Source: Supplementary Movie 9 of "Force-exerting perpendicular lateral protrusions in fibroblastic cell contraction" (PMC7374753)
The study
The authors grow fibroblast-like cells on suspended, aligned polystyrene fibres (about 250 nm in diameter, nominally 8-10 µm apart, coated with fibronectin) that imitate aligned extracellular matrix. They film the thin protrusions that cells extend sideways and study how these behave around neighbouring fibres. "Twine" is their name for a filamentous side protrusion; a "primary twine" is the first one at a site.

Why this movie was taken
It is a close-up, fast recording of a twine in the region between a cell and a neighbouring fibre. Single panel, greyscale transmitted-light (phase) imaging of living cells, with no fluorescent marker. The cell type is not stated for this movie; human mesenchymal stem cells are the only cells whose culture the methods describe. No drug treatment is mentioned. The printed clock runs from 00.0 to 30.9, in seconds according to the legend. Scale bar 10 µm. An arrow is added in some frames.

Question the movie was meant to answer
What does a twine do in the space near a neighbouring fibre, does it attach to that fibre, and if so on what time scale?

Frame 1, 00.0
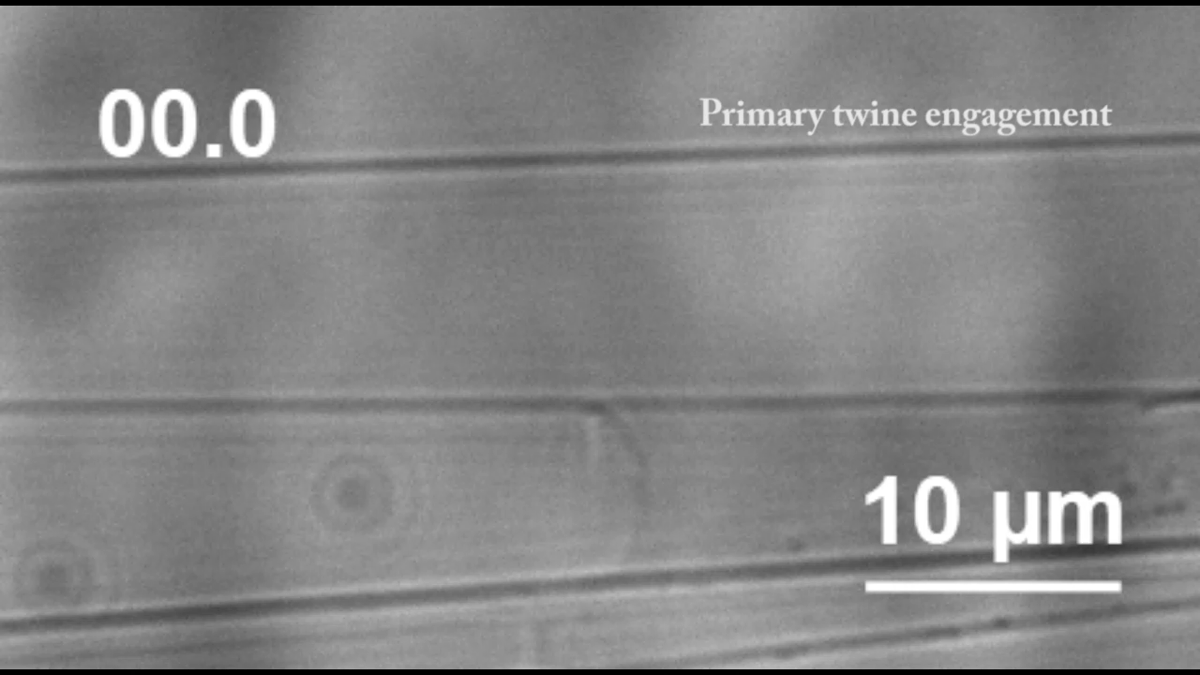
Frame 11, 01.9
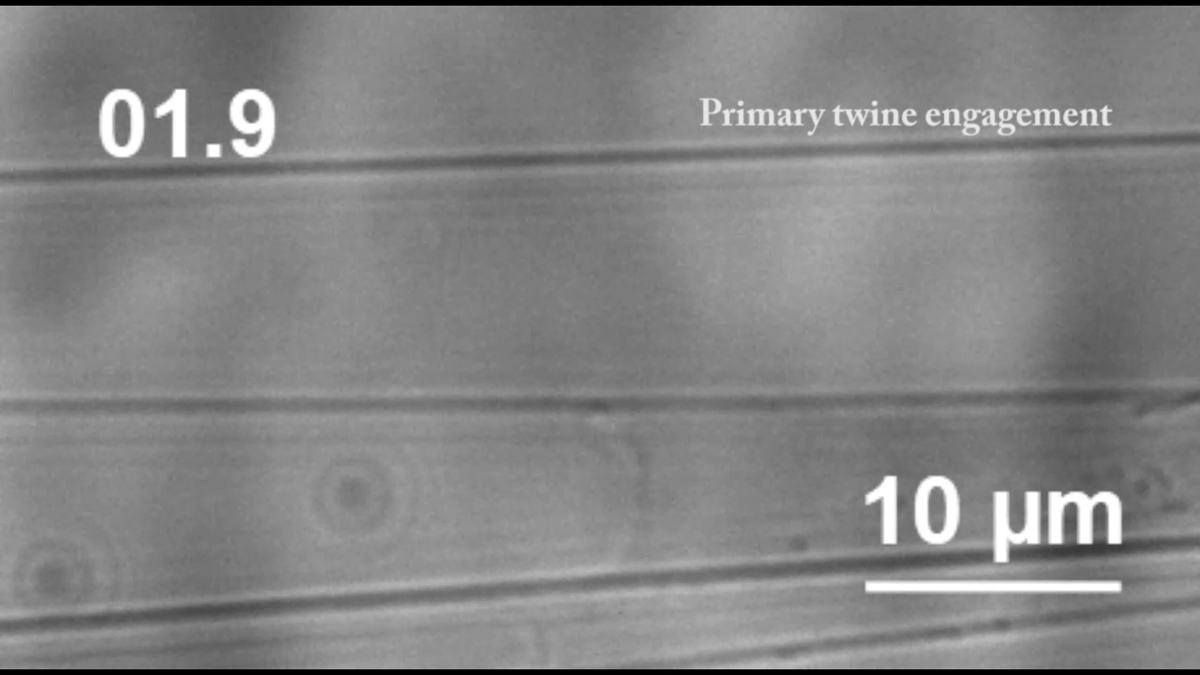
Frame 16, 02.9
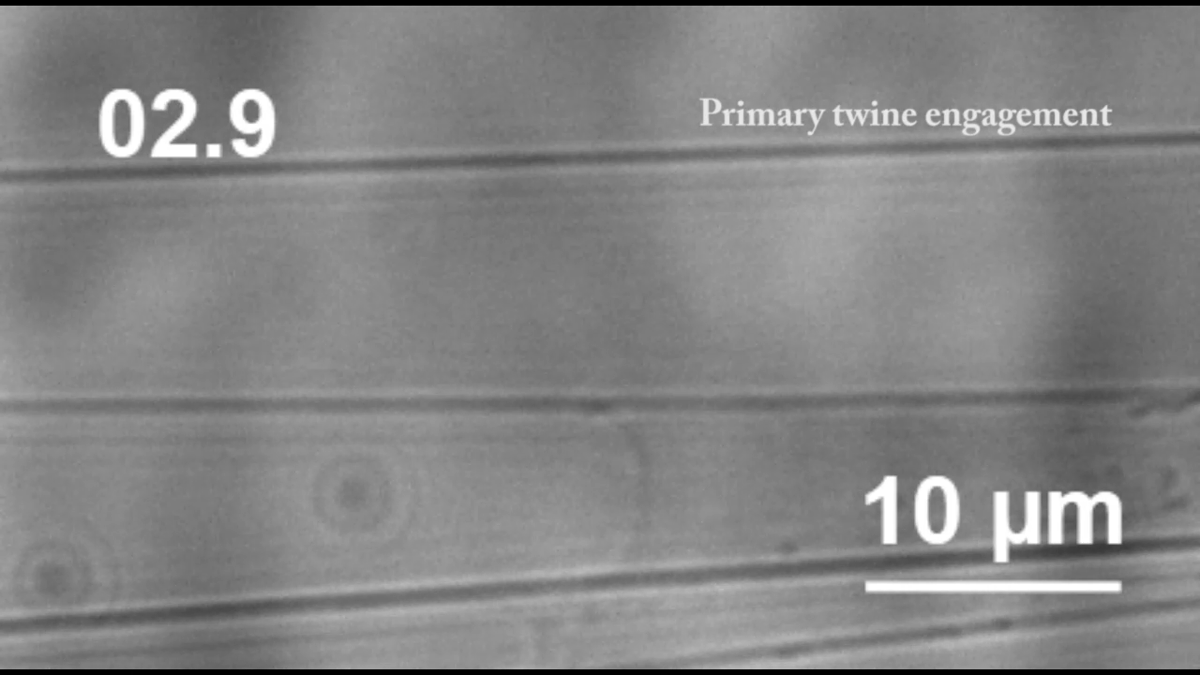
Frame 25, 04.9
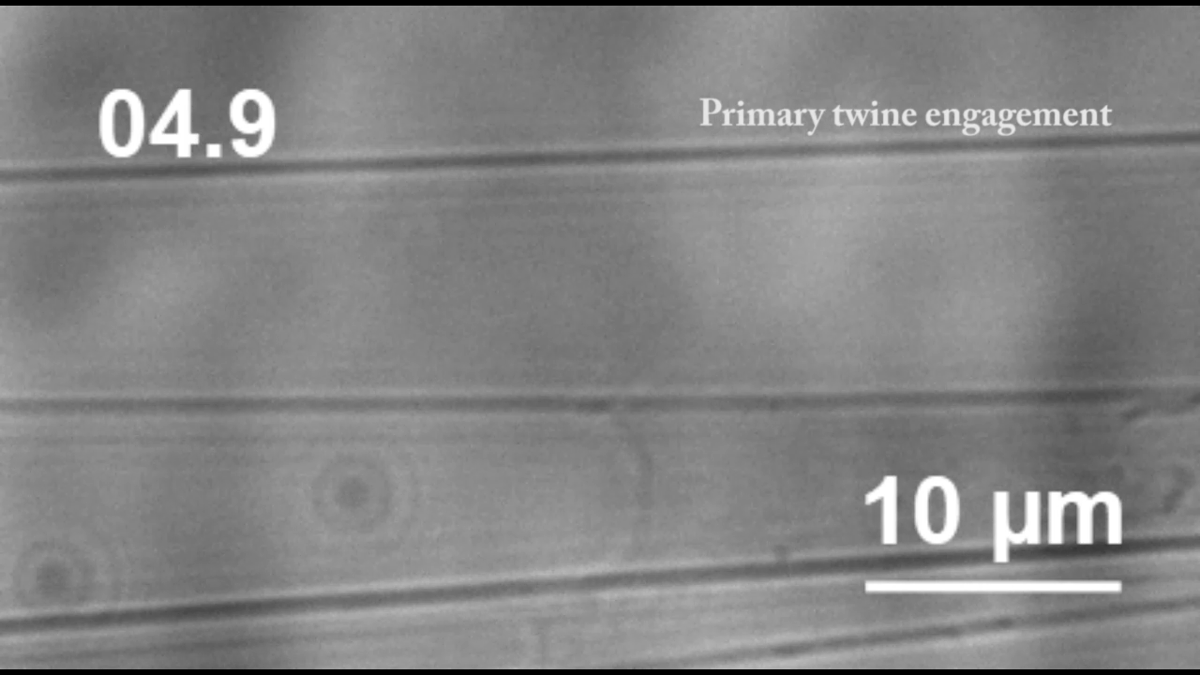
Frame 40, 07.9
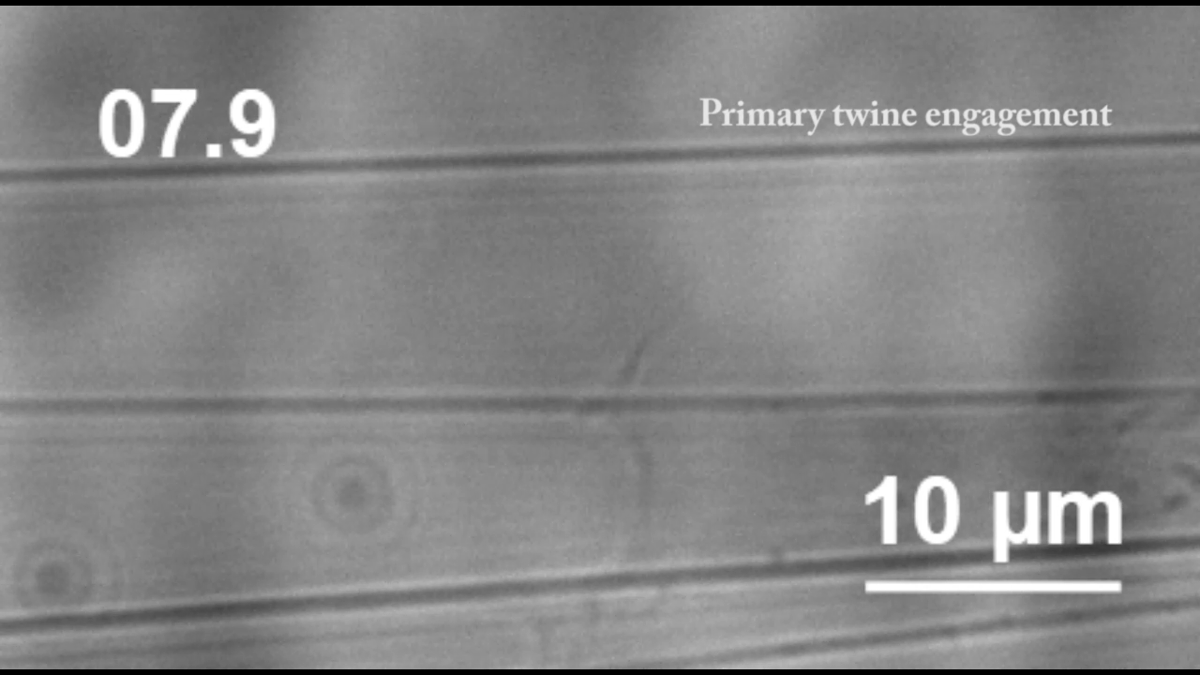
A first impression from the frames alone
A twine swings about 170° mostly in one direction in 9 s, too far for simple thermal rotation of a long shaft. Frames: a bright segment hangs below the middle fibre at 00.0, lines up with the fibre by 02.9, emerges in the upper gap by 04.9 and is nearly perpendicular by 08.9. Rotation is not seen to reverse until about 10-12 s, and the cell edge stays still. Known: filopodia rotate and lengthen far more slowly. Inference: a rough drag estimate for a hinged rod of about 11 µm gives thermal rotation of only some tens of degrees at most in this time. A directed cause is therefore more likely: local flow, activity at the root, or elastic recoil of a shaft that was bent or briefly stuck. The faster early turn and slower later turn would suit recoil toward a rest angle. Weak point: the shaft is hard to follow at 02.9-03.9, so the lower and upper segments could be two different twines, and depth changes distort the angles.

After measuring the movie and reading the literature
Cell whisker swings across its fibre before attaching
One thin cell protrusion turns through about 185 degrees in the picture plane in nine seconds, but much of this may be tilting in depth, its cause is untested, and the paper already says such protrusions swing freely.

What could not be tested comes first: there is no depth data, flow tracer or inhibitor, so the cause of this swing is open, and the thermal test does not exclude thermal motion.

The movie shows one thin protrusion (twine) where a cell edge meets a suspended fibre. The first reader saw it swing about 170° one way in 9 s and argued that this is too far for thermal motion.

The projected swing is real in 1 of 1 event. The file has 32 real images at about 1 s. One line turns round one root from about -110° (below the fibre), through 0° (along it), to about 78° (above) by 8.9 s. The images where the reader lost it still hold a blob at the fibre, in step with its neighbours, though one is marginal against blank images. That it is one shaft is inferred.

Much of the motion may be in depth. Visible reach rises from 2-3 µm to at least 8 µm in 2 s, then falls to about 4 µm, while contrast turns from bright to dark. Growth cannot do this: the paper's own twine advance is 0.1-0.2 µm/s (Fig. 4a). An earlier length value of mine came from the arrow halo and is withdrawn.

The 3D arc therefore depends on geometry. If the shaft crossed focus it is 142-166°, very unlikely by thermal motion. If it stayed on one side it is 39-90° for shafts of 10 to 5 µm, and the thermal chance of 61° runs from 0.001 to 0.35. The fast early turn is partly projection, so it does not show recoil. A root-driven swing is my favourite at about 45%. The cell edge near the corner shifts early, against the claim that it stays still.

In Movie 10 one twine turns about 40° and then 50° back. One-way swings of 180° were seen in 0 of 4 other movies; two of these are too slow to test and one was only viewed.

The paper already says twines swing freely in 3D and sway from their base, and that most end near perpendicular (Fig. 5b). Fig. 2c starts after the crossing and labels the lengthening growth. Quoted filopodial sweep rates reach 69 deg/s (PMC8960877), so 20 deg/s is ordinary.

Verdict: a single real example of a known behaviour. Left as new is its course across the base fibre and a caution about reading tilt as growth.

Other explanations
1. Thermal swing of a loosely hinged shaft: about 25%. Not excluded on the one-side geometry; unlikely if the focus crossing is real. The contrast sign was not calibrated.
2. Local flow: about 20%. No tracer in the medium; the fibre moves only about 1 px, which does not exclude weak flow.
3. Two different twines: about 10%. Continuity of angle and root is against it.
4. Growth explains the changing length: not favoured. It would need about 3 µm/s against about 0.1-0.2 µm/s in Fig. 4a, and reach also falls from 5.9 to 7.9 s.
5. Compression or focus artefact: under 5%. Keyframe jumps lie elsewhere and fibre contrast is stable.
Items 1, 2 and the root-driven cause share one scale and leave about 10% for other causes; items 3-5 answer a separate question.

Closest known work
Nearest: the source, PMC7374753 (opened): free 3D swing already stated; left as new is only the time course of one twine crossing its base fibre.
PMC8960877 (opened): filopodia sweep and rotate by actin twist, 0.4 deg/s mean when free; it quotes macrophage filopodia at 1.2 rad/s (about 69 deg/s) and growth cones at 0.016 Hz. The 20 deg/s here lies within that range, so the reader's 'far more slowly' is wrong. The macrophage original was not found.
PMC10497540 (passages opened): membrane coiling round suspended fibres, one turn in about 350 s; same geometry, much slower, ruffles.
PMC5736583 (passages opened): right-screw rotation of growth-cone filopodia; different cells.

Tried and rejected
Line search worked only at 4.9-8.9 s. Blob axis fit failed in several images and gave a false reach at 5.9 s from the arrow halo, replaced by a check. Darkest-angle tracking in Movie 10 jumped between fringes; limited-step tracking worked for the right twine only. The 61/144° arcs and the 1e-8 thermal figure for 100° assumed 10 µm and by-eye lengths; replaced by the range in a check. Exponential recoil fit not used as evidence. Search for rapid recoil of protrusions found no match.

